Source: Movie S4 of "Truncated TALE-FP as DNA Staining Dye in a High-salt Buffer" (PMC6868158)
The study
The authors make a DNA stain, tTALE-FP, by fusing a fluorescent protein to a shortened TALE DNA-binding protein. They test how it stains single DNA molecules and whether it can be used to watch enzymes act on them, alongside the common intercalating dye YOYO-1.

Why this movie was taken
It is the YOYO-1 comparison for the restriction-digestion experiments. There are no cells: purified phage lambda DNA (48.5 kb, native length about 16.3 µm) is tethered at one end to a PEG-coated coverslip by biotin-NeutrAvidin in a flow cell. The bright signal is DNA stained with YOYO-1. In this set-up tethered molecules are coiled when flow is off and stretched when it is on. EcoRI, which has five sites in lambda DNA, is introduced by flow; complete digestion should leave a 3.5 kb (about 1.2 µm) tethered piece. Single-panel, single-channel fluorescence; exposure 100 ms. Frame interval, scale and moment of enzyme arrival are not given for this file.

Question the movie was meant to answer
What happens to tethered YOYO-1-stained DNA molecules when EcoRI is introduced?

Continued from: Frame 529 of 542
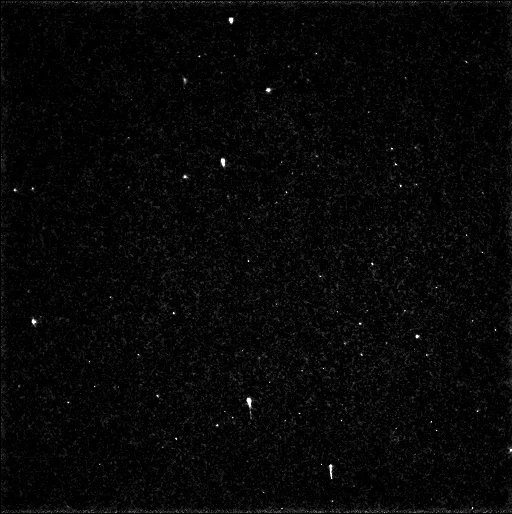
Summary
Each lambda DNA molecule is a flexible polymer tethered at one end, so its length reflects flow drag pulling against thermal recoil. YOYO-1 shows where DNA remains. In frame 1 the molecules were relaxed coils. Flow began drawing them out around frames 49–53, each extending to one side of its old coil position, which marks the anchor. By frame 61 most were aligned rods. Defocus dimmed the field around frames 71–87, but nearly all molecules then reappeared. Frame 97 showed near-steady extension.

Isolated breaks came first (frames 67, 87 and 97). Several chains broke close together by frame 147, losing DNA from the free end and keeping the anchored end. Of 38 isolated full-length chains, 23 were still near full length at frame 159, 9 at 168, 2 at 189 and none by 227, while freed fragments washed past. By frame 255 most were point-like remnants. From about frame 321 no clear new cut appeared, and the few longer pieces slowly compacted through frame 529. Repeated images and the unknown frame interval prevent rate measurements.

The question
Tethered YOYO-1-stained DNA is cut extensively, in unsynchronised steps, down to short anchored remnants, as EcoRI digestion predicts. The movie answers this clearly for the loss of DNA, but only partly for its cause and completeness. Compare frame 97 or 147 (mostly long rods) with 255 (mostly points); frames 159–189 show the steps. A spot remains at 31 of 34 isolated anchors at frame 255, which supports tethered stubs, though blur prevents confirming 3.5 kb. Straight surviving rods argue against recoil from stopped flow. Enzyme arrival is not marked and there is no no-enzyme control. Illuminated YOYO-1 breaks lambda DNA in other work [PMC4705684], and the break at frame 97 left about three quarters of its chain, more than any EcoRI site should, so some photocleavage is likely. Digestion was not visibly complete.

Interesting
1. Many chains paused at about a quarter of full length (roughly 22–30%), few at two fifths or a half, and many went to a spot between one image and the next. EcoRI sites lie about 7, 19, 35, 46 and 56% of the way from the tether, so the common pause may be the 19% site, enlarged by blur. This could mean that sites near the tether are cut early, or that several cuts fall between images. I am fairly confident of the pause, less of its site. Length histograms from continuous recordings, against the EcoRI map and a no-enzyme control, would test this.

2. Some survivors were unusual before digestion. The long one below centre was already about two thirds to three quarters as long as its neighbours at frames 97–147, yet nearly twice as bright per length, so it probably holds more than one strand side by side, such as a folded chain or two chains. The one near the bottom had its own coil before flow and was only overlapped by a neighbour that was cut. They may be tangled, broken or tethered by the opposite end, leaving EcoRI no reachable site. Low-to-moderate confidence; end-specific probes and fresh enzyme would test it.

3. Late remnants formed bright free-end heads above thin stems (frame 529). The longest shortened by more than a third after frame 255 while its total signal fell by about a third, similar to the stubs, so the dimming looks general rather than a loss of DNA from this chain. Weakening flow is possible, and so is dye loss: Mg2+ lowers both the brightness and the extension of YOYO-1-stained DNA in nanochannels [PMC12455114]. Tracer beads and restoring flow would separate these.

